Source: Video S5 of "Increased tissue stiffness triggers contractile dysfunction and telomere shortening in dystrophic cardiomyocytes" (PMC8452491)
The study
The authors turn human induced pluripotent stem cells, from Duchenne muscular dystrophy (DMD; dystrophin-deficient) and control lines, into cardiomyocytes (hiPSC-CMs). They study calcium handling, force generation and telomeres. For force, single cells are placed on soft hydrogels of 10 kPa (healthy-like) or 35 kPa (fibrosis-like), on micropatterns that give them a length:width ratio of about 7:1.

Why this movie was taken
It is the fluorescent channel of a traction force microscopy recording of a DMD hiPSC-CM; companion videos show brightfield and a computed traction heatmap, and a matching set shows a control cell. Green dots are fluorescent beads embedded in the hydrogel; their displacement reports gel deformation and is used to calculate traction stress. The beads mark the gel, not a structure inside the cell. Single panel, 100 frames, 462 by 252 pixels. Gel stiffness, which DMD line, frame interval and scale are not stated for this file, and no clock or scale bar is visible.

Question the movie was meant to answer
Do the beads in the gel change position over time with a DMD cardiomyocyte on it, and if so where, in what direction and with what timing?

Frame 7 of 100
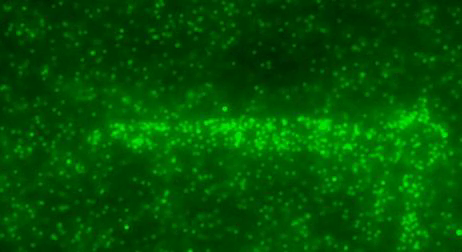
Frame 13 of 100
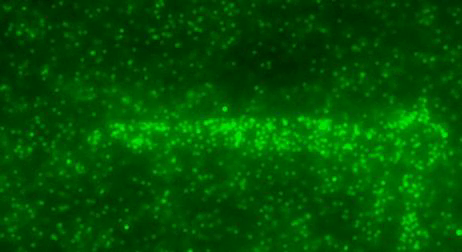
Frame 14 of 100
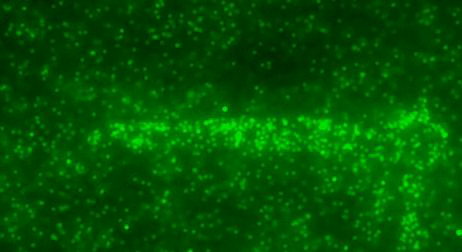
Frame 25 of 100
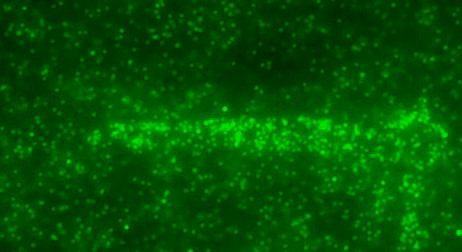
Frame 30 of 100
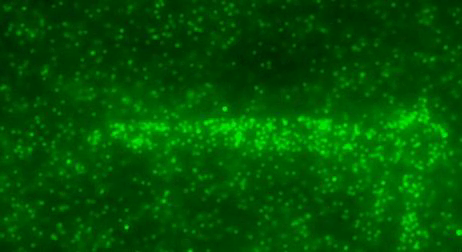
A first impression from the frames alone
The load moves from the cell end toward the middle within every beat. In the frame-by-frame bead measurements recorded in the notes, gel under the branch-side end is pulled first and recoils first. Gel just on the branch side of mid-cell peaks one or two frames later (about frames 9, 39, 54, 69, 84-85 and 99) and lets go last. The shifts are subpixel and cannot be judged by eye in the contact sheets. Recurrence in the same place and order over successive beats argues against noise or a chance local calcium release. A cardiomyocyte that activates and relaxes as one unit should load and unload its adhesions nearly together. Inference: end sarcomeres may relax early and be re-stretched by central sarcomeres that are still active, or adhesion strength may differ along the cell. The summary says the control cell lacks this lag, but that is one cell. Slow gel response near mid-cell remains possible.

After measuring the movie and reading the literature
Pull passes from cell end to middle
In one dystrophin-lacking heart cell, the gel under one tip was released about two to four frames before the gel near mid-cell in 6 of 6 measured beats; whether healthy cells do the same could not be tested, because the one control cell hardly moves its mid-cell gel.

A patterned heart cell usually pulls the gel inward at both ends and lets go at about the same time. In this DMD cell the gel just right of mid-cell lets go later than the gel under the right tip in 6 of 6 measured beats. The tip peaks 2.4 frames after onset and half-recoils at 4.1; near mid-cell the figures are 4.0 and 6.8. With identical kinetics at both sites and the movie's own noise, the relaxation lag was 0.16 ± 0.84; 5 of 6 real beats exceed the largest null value. The peak lag is weaker, since 3 of 6 beats show only one frame, which noise can give. The mean loading lag, 0.8 frame, was not tested. Bead centroids agree at the two main sites but are mixed between them. Traction moves between two fixed sites. So the observation is confirmed, mainly as a difference in letting go.

The tests that would settle the cause were not possible: no sarcomere or calcium label and one cell per genotype. Force balance is poor late in the beat.

Brightfield S4, a separate recording of the cell, has the same order in 5 of 5 beats. On average its right segment shortens and recovers within four frames, when the left segment is shortest and the part between is stretched. I infer segments out of step (about 70%); uneven adhesion or delayed activation remain possible. The reader's re-stretch of end sarcomeres is only weakly supported, and some brightfield positions break the smooth order.

The control comparison is weaker than the first reader's summary. Control end sites are synchronous, but its mid-cell gel barely moves, so a mid-cell lag there is untestable. Its cell interior lags its ends by about 1.2 frames, so some asynchrony exists without disease. Nothing here can be assigned to dystrophin.

The authors' heatmap S6 shows the pattern in 5 of 5 beats, apparently from the same frames and partly exaggerated by its display cut-off. I found no description of it in the passages read, Fig 3 or mmc1; mmc9, the combined article and supplement, was not opened separately. If paced at 1 Hz as in Fig 3A, a frame is about 65 ms and the relaxation lag about 180 ms (inference).

The nearest paper opened, PMC13574337, shows largely stochastic sarcomere tug-of-war in such cells. What is left as new is a fixed-order gel hand-off in one DMD cell. PMC11208611 reports lower "synchronicity" in DMD cells on stiff gels, undefined in what I read. This is a real single-cell example of a known kind of behaviour.

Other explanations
1. Uneven adhesion or anchors of different stiffness with synchronous sarcomeres (about 13%). For: two fixed traction sites, same order every beat. Against: cell-body segments change length out of phase.
2. Delayed activation from the right tip, calcium or electrical, as sole cause (about 9%). For: mean half-rise 0.8 frame late. Against: relaxation lag is larger (2.7), and left gel (1.4-1.6) rises before mid-cell (2.0-2.4), so no simple sweep. Calcium not imaged.
3. Slow local gel response near mid-cell (about 6%). For: long tail at x=230-250. Against: cell body has the same timing; the gel at the nearby tip recoils quickly.
4. Two overlapping cells or a hidden boundary (about 1%): brightfield looks like one cell, no stain.
5. Tracking or compression artefact (about 1%). Against: null, windows, centroids, separate brightfield recording.
Ordinary immature hiPSC-CM behaviour unrelated to DMD is compatible with the best explanation and is not excluded: the control's interior also lags.

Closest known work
Nearest: PMC13574337 (eLife; opened in passages). Same: patterned single hiPSC-CMs on 5-85 kPa gels whose series elements move out of step, more so on stiff gels, with late over-extension. Differs: individual sarcomeres, largely stochastic; here cell-scale segments in a fixed order (6 of 6 beats), read out in the gel. Its abstract proposes that cardiomyopathy makes the pattern more deterministic; that is a proposal. Left as new: a repeated gel hand-off between two anchors in one DMD cell.
PMC11208611 (CONTRAX; opened): DMD hiPSC-CMs on 10 and 35 kPa; Fig 9 legend reports loss of force and "synchronicity" at 35 kPa. No definition found in the passages read; it may mean beat-to-beat or pacing regularity.
PMC8933505 (opened): DMD hiPSC-CM contractile heatmaps and beating velocity; no regional timing in passages read.
PMC9013801 (title and abstract opening only): sarcomere-length variability within single cardiomyocytes.

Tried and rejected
Rejected: window or reference dependence; relaxation lag as noise; drift, repeats, saturation; mid-cell focus change (tip beads lose up to 4.6% contrast during fastest motion, unexplained, possibly the fixed 5-px window); travelling wave, in favour of two sites.
Withdrawn after checking: "both ends release first" (outer left gel is slow); "the control lacks the lag" (its mid-cell gel has s.d. only 0.02-0.04 px at x=200-260; two control beads at x 220-232 peak one frame after most end beads, at 0.03 px); a fully synchronous control cell (interior half-relaxes mostly at 3.9-4.7 against 2.8-3.3 at the ends).
Not run: per-beat test of segment lengths, null for half-rise lag, sarcomere or calcium timing.

